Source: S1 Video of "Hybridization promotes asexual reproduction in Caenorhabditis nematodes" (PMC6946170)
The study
The authors cross two sister species of Caenorhabditis nematodes that each consist of females and males, C. nouraguensis and C. becei, and examine how the offspring develop and which maternal and paternal chromosomes they inherit.

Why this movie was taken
It is the within-strain reference for C. nouraguensis, to be compared with films of embryos from the crosses between species. The embryos come from females of the wild-isolate strain JU1825 mated to males of the same strain. Gravid females were cut open in buffer about 24 h after the L4 larval stage, and the released embryos were mounted together on a 2% agarose pad under a sealed coverslip. Imaging is transmitted-light DIC (60x oil lens), greyscale, with no fluorescent marker; z-stacks were taken every 3 min for 10 h. It is a single panel with several embryos in one field, some cut by the frame edge. No clock or scale bar is printed in the frames shown.

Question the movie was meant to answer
How does each embryo from this within-strain cross develop over the recording, and how far does it get?

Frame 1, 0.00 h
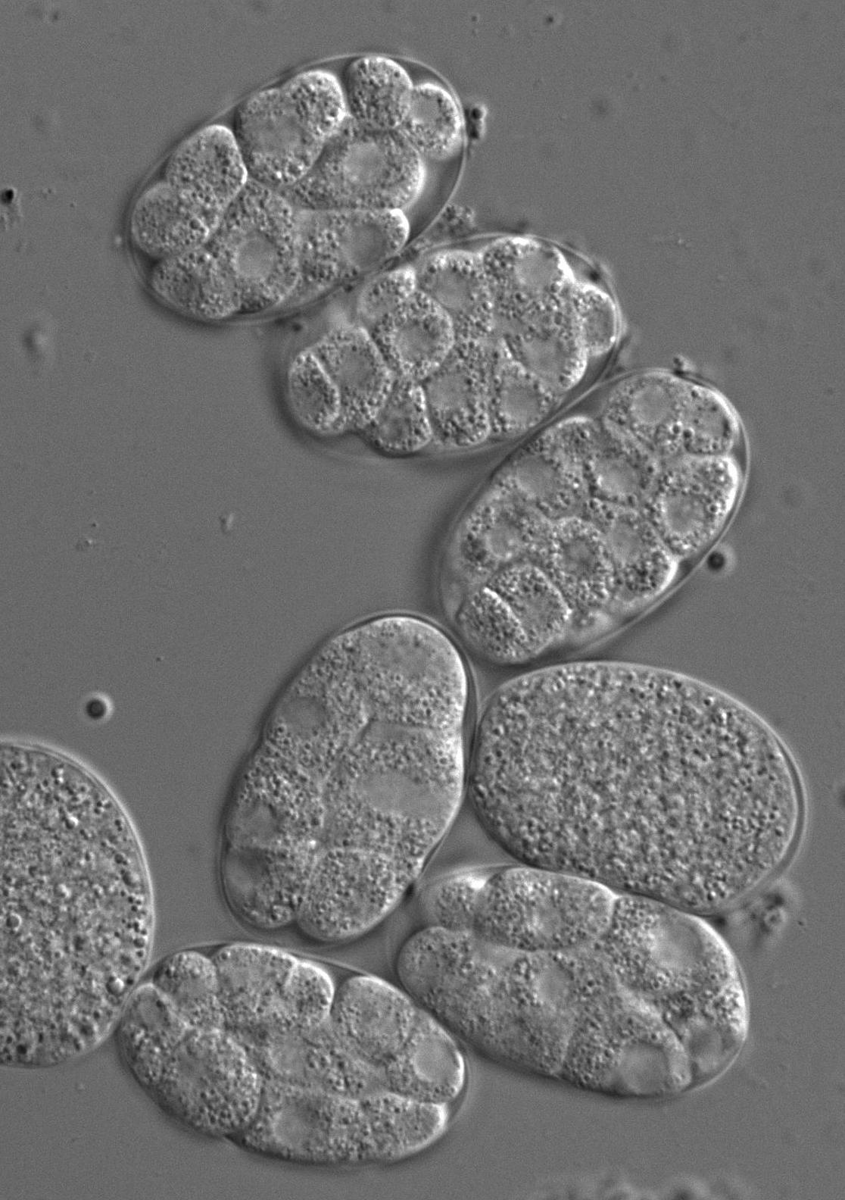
Each fertilised *Caenorhabditis* egg carries its mother's yolk, proteins and mRNAs inside an eggshell and receives chromosomes and centrioles from the sperm. In *C. elegans*, the early blastomeres divide rapidly without growing, through a nearly fixed series of unequal cleavages that sets up the founder lineages. Maternal products drive most of this, while gastrulation and body shaping increasingly need the embryo's own genes. Here both parental genomes come from JU1825 and should be compatible, so the film tests how far normal development carries each embryo and sets the standard for the hybrids.

Six embryos are already cleaving, and not in step, as expected if they were fertilised at different times before dissection. The least advanced, near the centre, shows about six large blastomeres in this focal plane; the others show roughly eight to a dozen smaller ones, so true counts are higher. Smooth, round interphase nuclei exclude the yolk granules, and blastomeres of unequal size fit asymmetric division. Fluid-filled space separates some blastomeres from the shell.

Two other eggs, one cut by the frame edge, are filled with granules and show no furrow or clear nucleus. They could be newly fertilised zygotes, unfertilised oocytes or arrested eggs; only later division would identify them as viable.

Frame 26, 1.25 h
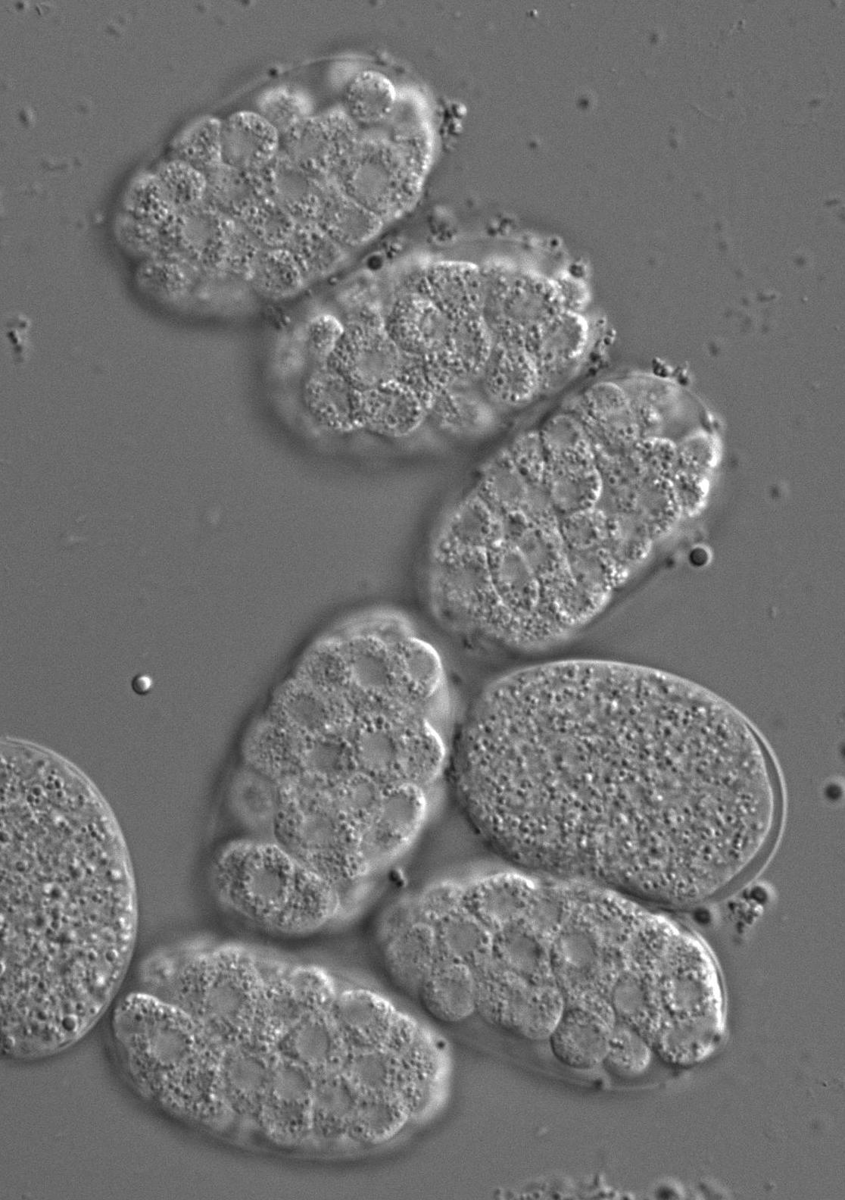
All six cleaving embryos keep dividing their existing cytoplasm without growing: each still occupies about its original shell volume but now holds many more, smaller blastomeres with smaller nuclei. The least advanced embryo has gone from about six to around fifteen cells in the focal plane, so it is progressing as its neighbours did. Round nuclei reappear between divisions, as expected if repeated mitoses are succeeding. Exact counts are unsafe because focus now lies nearer the embryo surfaces. In *C. elegans*, gastrulation begins at about 26 cells, so some embryos may be entering it, but no cell can be followed inward here.

The two granular eggs remain undivided, with no lasting nucleus or furrow, and their granules keep the same arrangement from one view to the next since the start, so no streaming is visible. Healthy zygotes should normally have cleaved in 1.25 h, so arrest or failed fertilisation is now more likely. In the complete one, a clear gap separates the cytoplasm from its envelope at one end; it was already there at 0.00 h and has hardly widened. If that envelope is a true eggshell, which *C. elegans* builds after fertilisation, arrest after sperm entry becomes more plausible.

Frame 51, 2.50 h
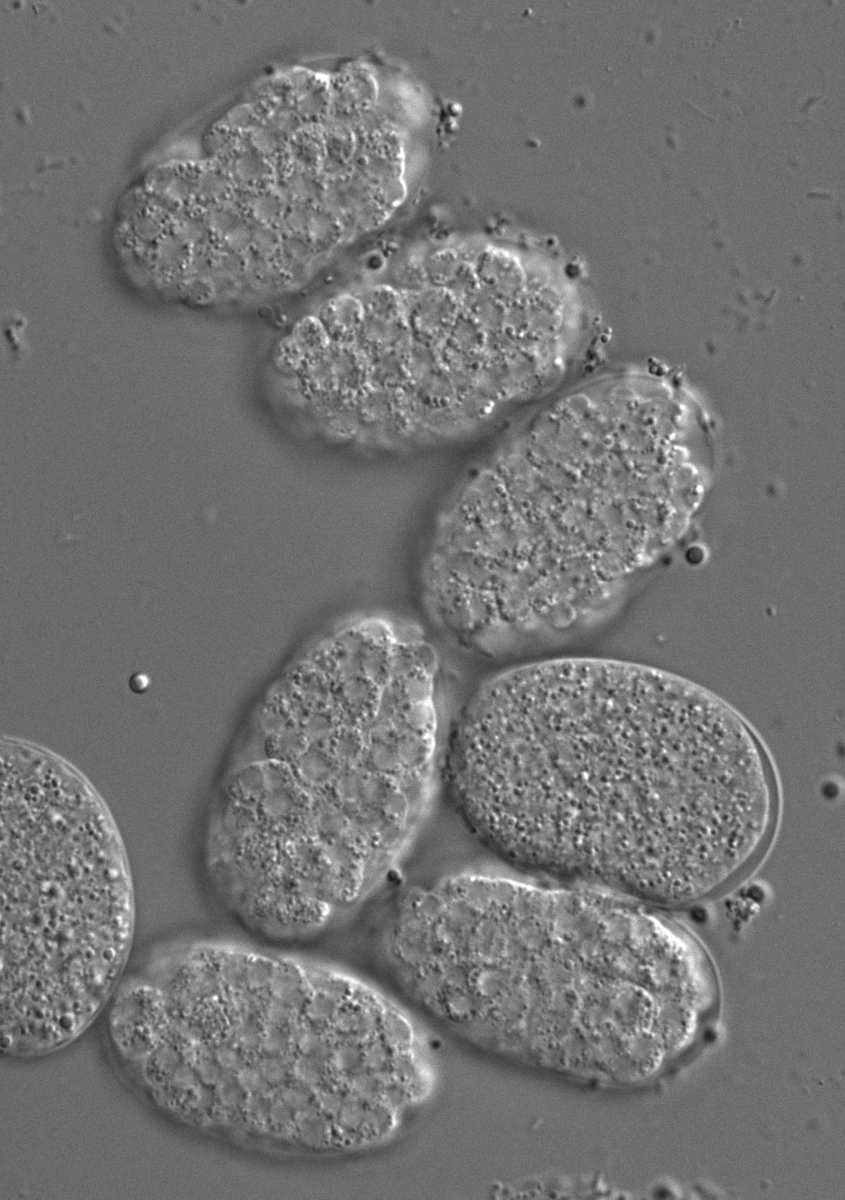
The six embryos are still in their proliferative phase, with repeated rounds of mitosis splitting the same cytoplasm into many more, smaller cells, while body shape has not yet begun to form. Small nuclei now crowd each focal plane, and the rounded blastomeres that bulged at the surface have given way to a more compact mass, probably through smaller cell size and adhesion. The least advanced embryo keeps pace but still has some larger cells along one side. In *C. elegans*, lineages divide at different rates, so these may be slower-cycling cells, though their identity is unknown. Gastrulation is probably under way by now, but no ingressing cell can be followed.

The two granular eggs still have not cleaved. In the complete one, even the granules hold nearly the same arrangement, with no sign of cytoplasmic streaming or spindle assembly. This makes a late-starting zygote unlikely, but cannot separate an unfertilised oocyte from an arrested egg.

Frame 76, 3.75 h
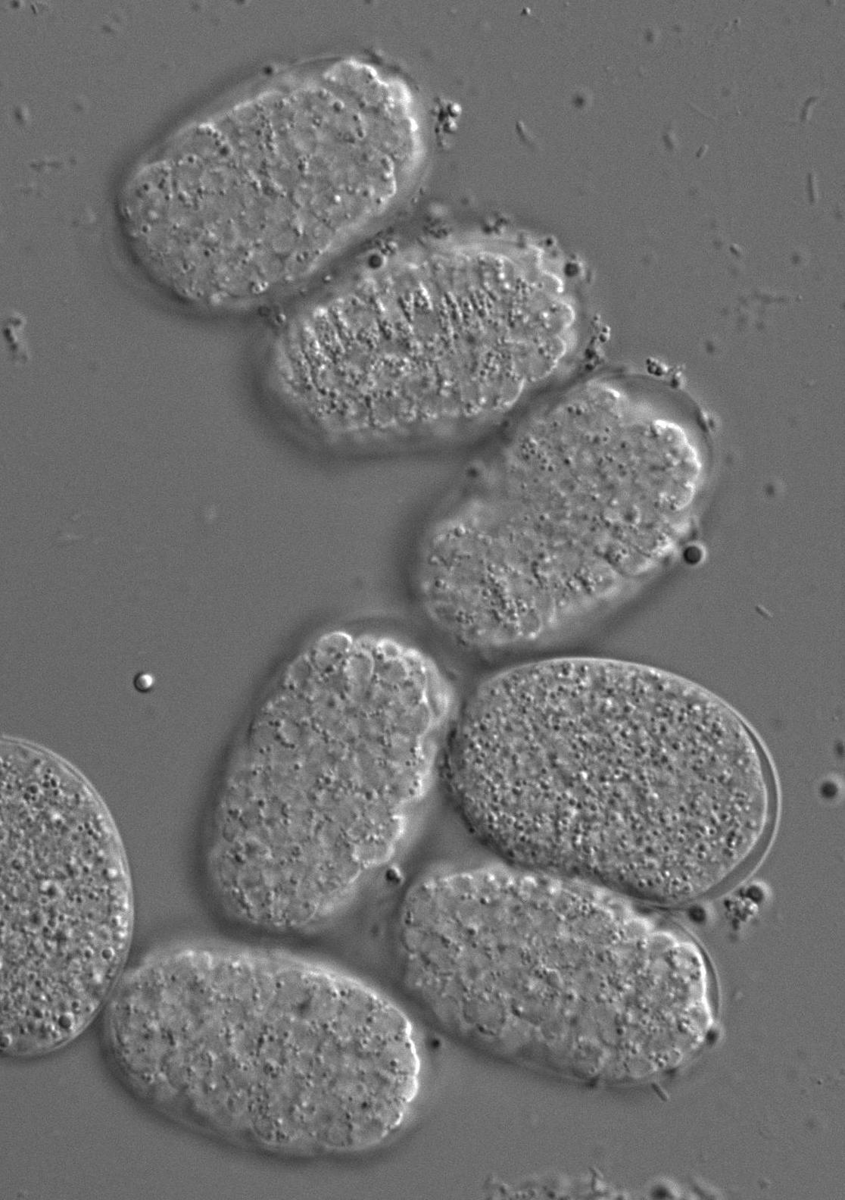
The two leading embryos are passing from proliferation into morphogenesis, as epidermal cells begin to organise a body. In the second embryo of the upper chain, yolk granules scattered among rounded cells at about 3.1 h line up from 3.55 h, forming parallel transverse rows by 3.75 h. This fits dorsal epidermal cells elongating across the embryo; in *C. elegans*, two such rows wedge between each other by actin- and microtubule-dependent crawling. Interdigitation itself cannot be resolved here.

Its neighbour develops a shallow dent on one long side, clear by 3.75 h, probably the first ventral bending toward the bean or comma stage. True elongation has not begun.

The other four embryos form smoother masses of still smaller cells, so divisions continued, and the one that started least advanced has kept developing. Their epidermal cells are either not yet patterned or face away from this focal plane. The two granular eggs remain uncleaved, strengthening the case that they are inviable.

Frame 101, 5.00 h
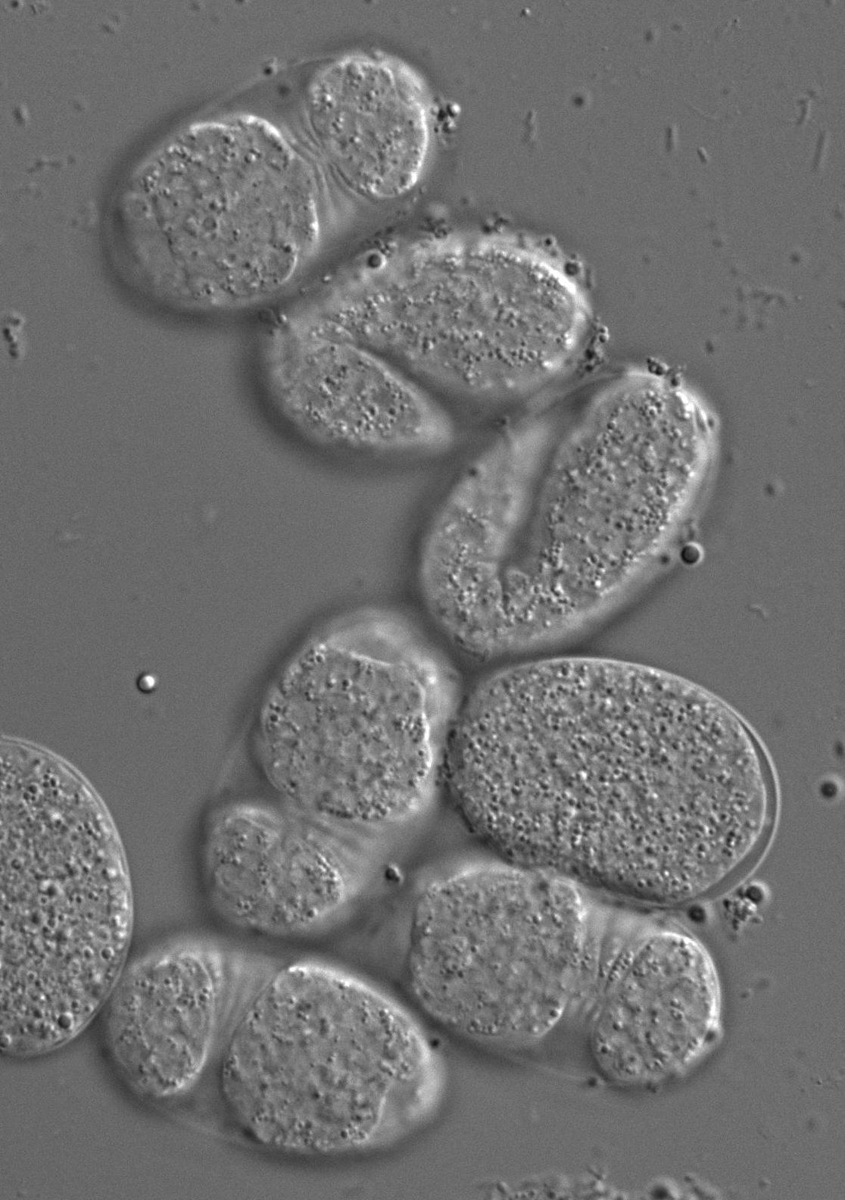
All six cleaving embryos are now bending and beginning to lengthen into worms, so the four that seemed unpatterned at 3.75 h were only up to about an hour behind. The dented embryo deepens its ventral cleft by 3.95 h, then extends a tail along its trunk, nearing two-fold by 5.00 h. The second shows its own ventral notch by about 4.25 h and has a tapered tail by 5.00 h.

The other four pinch into a larger and a smaller lobe, the lowest first, from about 4.2 h, and the topmost last, by 4.75 h. These are probably folded bodies seen ventrally or obliquely, with the thin bridge lying out of focus.

In *C. elegans*, actomyosin contraction in lateral epidermis, guided by circumferential actin bundles, squeezes the body longer. The smoother outlines fit a closing epidermal sheet; fine transverse lines across the bridges may be epidermal folds or actin bundles.

This shaping normally requires embryonic transcription, so both genomes' products appear sufficient. The granular eggs remain uncleaved.

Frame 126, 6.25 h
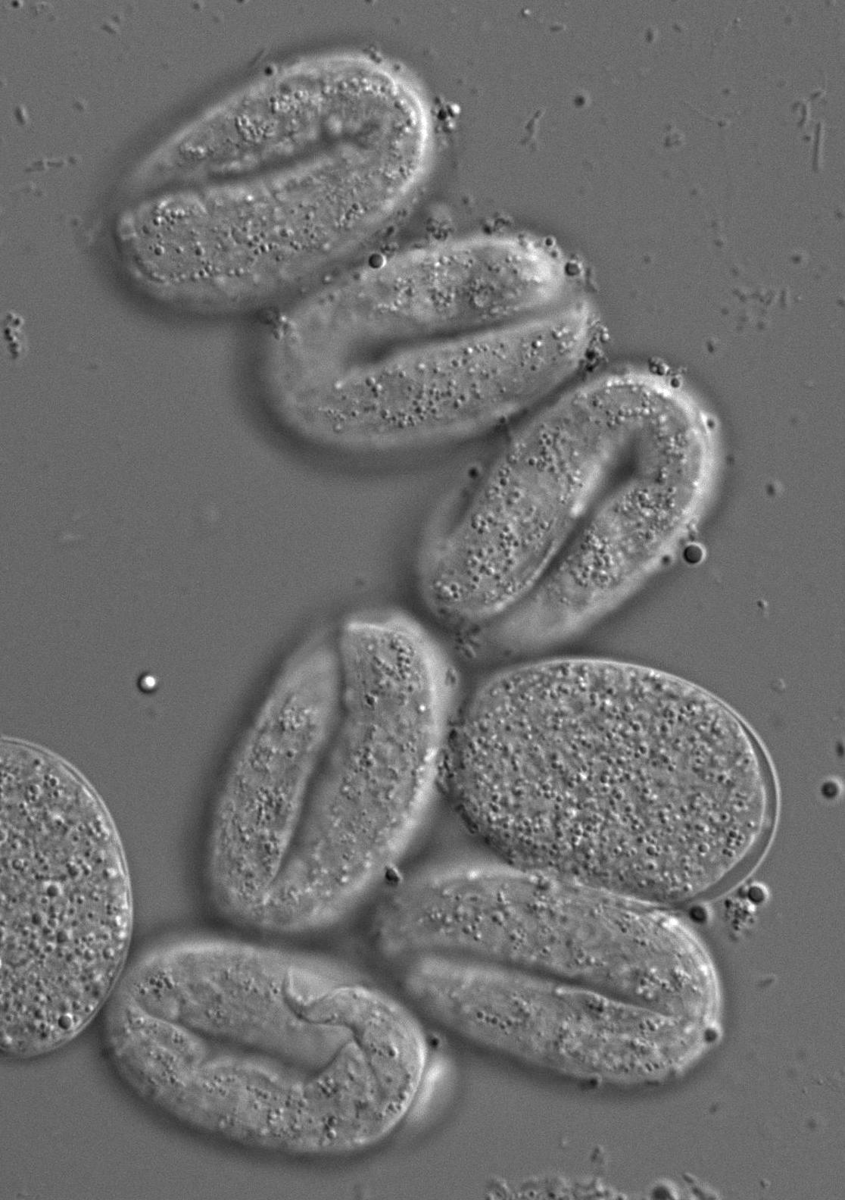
The two leading embryos have lengthened past two-fold and begun to move, so their body-wall muscles are probably contracting. From about 5.4 h both take a different posture almost every frame: the second embryo curls its tail short at 5.40 h, its neighbour has refolded by 5.45 h, and at 6.05 h a narrowed, looped part of that neighbour's body lies across the rest. Slow epidermal squeezing alone would not explain such reversible shifts. In *C. elegans*, muscle twitching starts just before two-fold, and its pull on the epidermis is needed to elongate further; mutants without working muscle stall at two-fold (PMC3419604).

The other four turn onto their sides between about 5.2 and 5.6 h, confirming that their paired lobes were the two arms of one bent body. Each tail then extends along the trunk, reaching roughly two-fold by 5.6 to 6.25 h. The two lowest embryos also change posture from about 5.7 h: one swings its tail out of and back into view between 5.65 and 5.85 h, while the other repeatedly bends its tail end. Their own muscles have probably started working. The middle and topmost embryos still extend mostly smoothly.

All six cleaving embryos therefore remain on course, while the granular eggs are still uncleaved.

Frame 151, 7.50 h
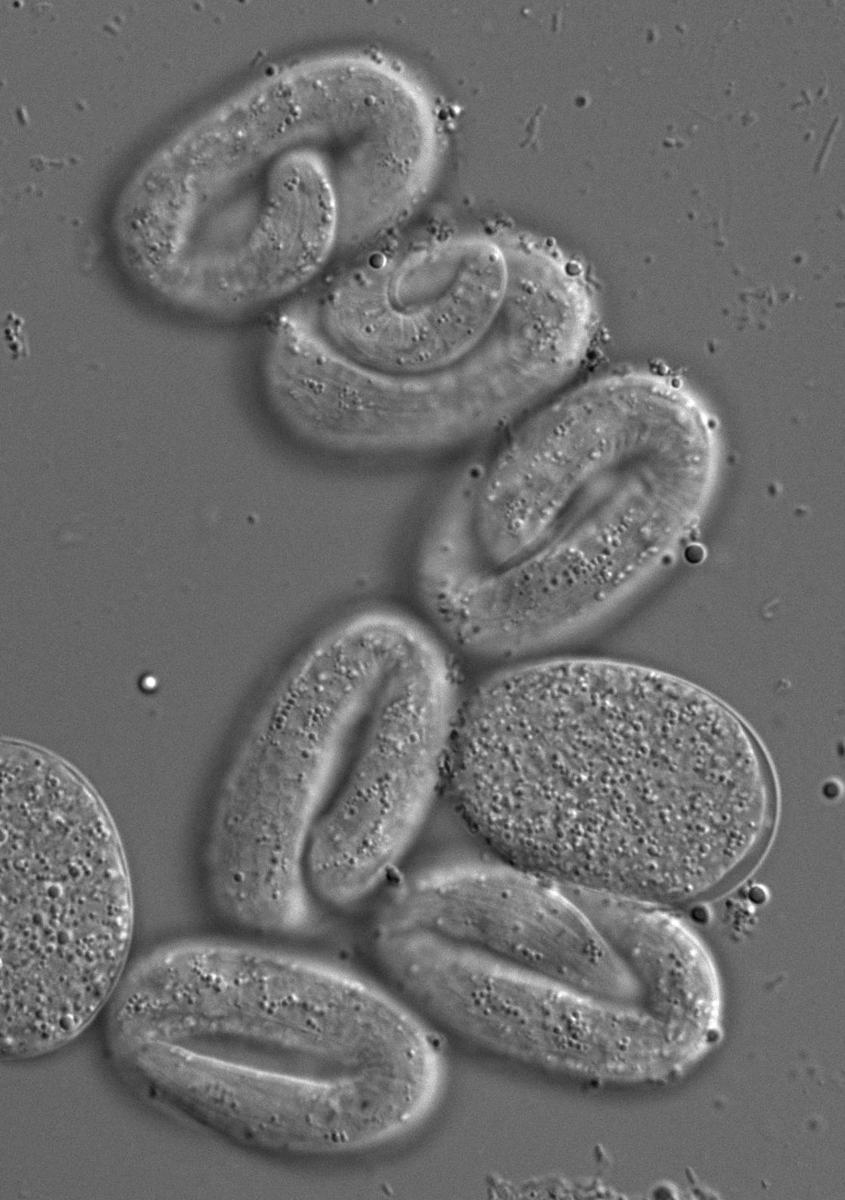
All six cleaving embryos are now in muscle-driven late elongation, lengthening inside shells that do not grow, so each body must thin and fold over itself. Body-wall muscle is probably active in every one: the topmost and middle embryos, the last to start, flex one body end from about 6.35 to 6.4 h, the topmost coils an end by 7.20 h, and the others keep changing posture. In the second embryo of the upper chain, a third length of body lies between the outer arms by 7.10 h and a slim end curls by 7.50 h, suggesting it is nearing three-fold. Passing the stage where *C. elegans* muscle mutants stall implies that muscle and its attachments to the epidermis work here.

Fine transverse lines now mark parts of its surface. They could be circumferential actin bundles, epidermal folds or early cuticle furrows; in *C. elegans*, the first larval cuticle is secreted around this stage, patterned by those bundles.

The granular eggs remain uncleaved. No embryo has hatched.

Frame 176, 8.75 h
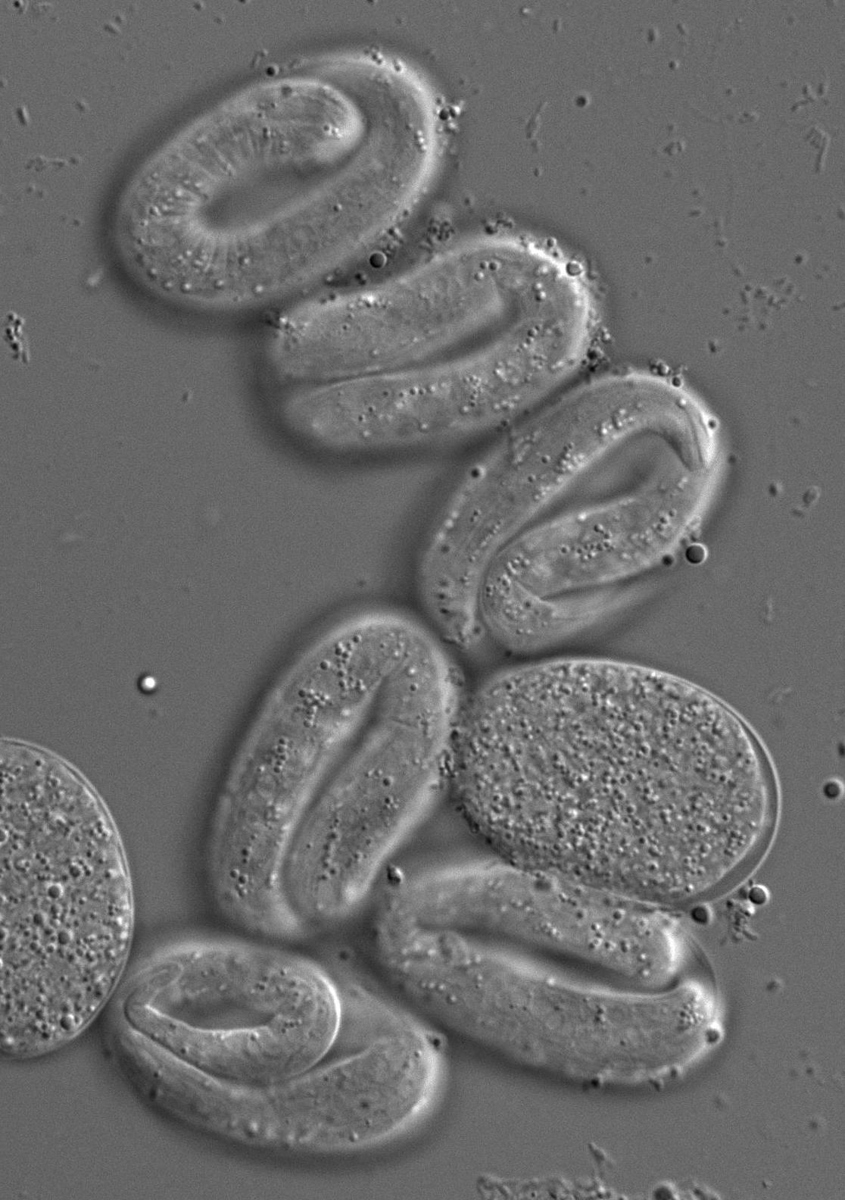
All six cleaving embryos are now long, actively moving worms, probably at or near three-fold, with working body-wall muscle. Between successive views they shuffle whole lengths of body: the embryo beside the granular egg is coiled with a slim curled end at 7.70 h, a plain fold at 8.10 h and re-wrapped by 8.55 h, while the lowest embryo winds into a tight loop over its trunk by 8.75 h. Such reversals fit dorsal and ventral muscles contracting alternately, possibly already under neural control.

Narrow body ends in the two lowest embryos show fine lengthwise lines, clearest between 7.90 and 8.55 h. These could be muscle, longitudinal folds or, if these ends are heads, the pharynx and mouth lining. Transverse lines fan across the inner bend of the topmost embryo by 8.75 h, which favours epidermis or new cuticle buckling under compression, though actin bundles remain possible.

No embryo hatches, and the granular eggs remain uncleaved.

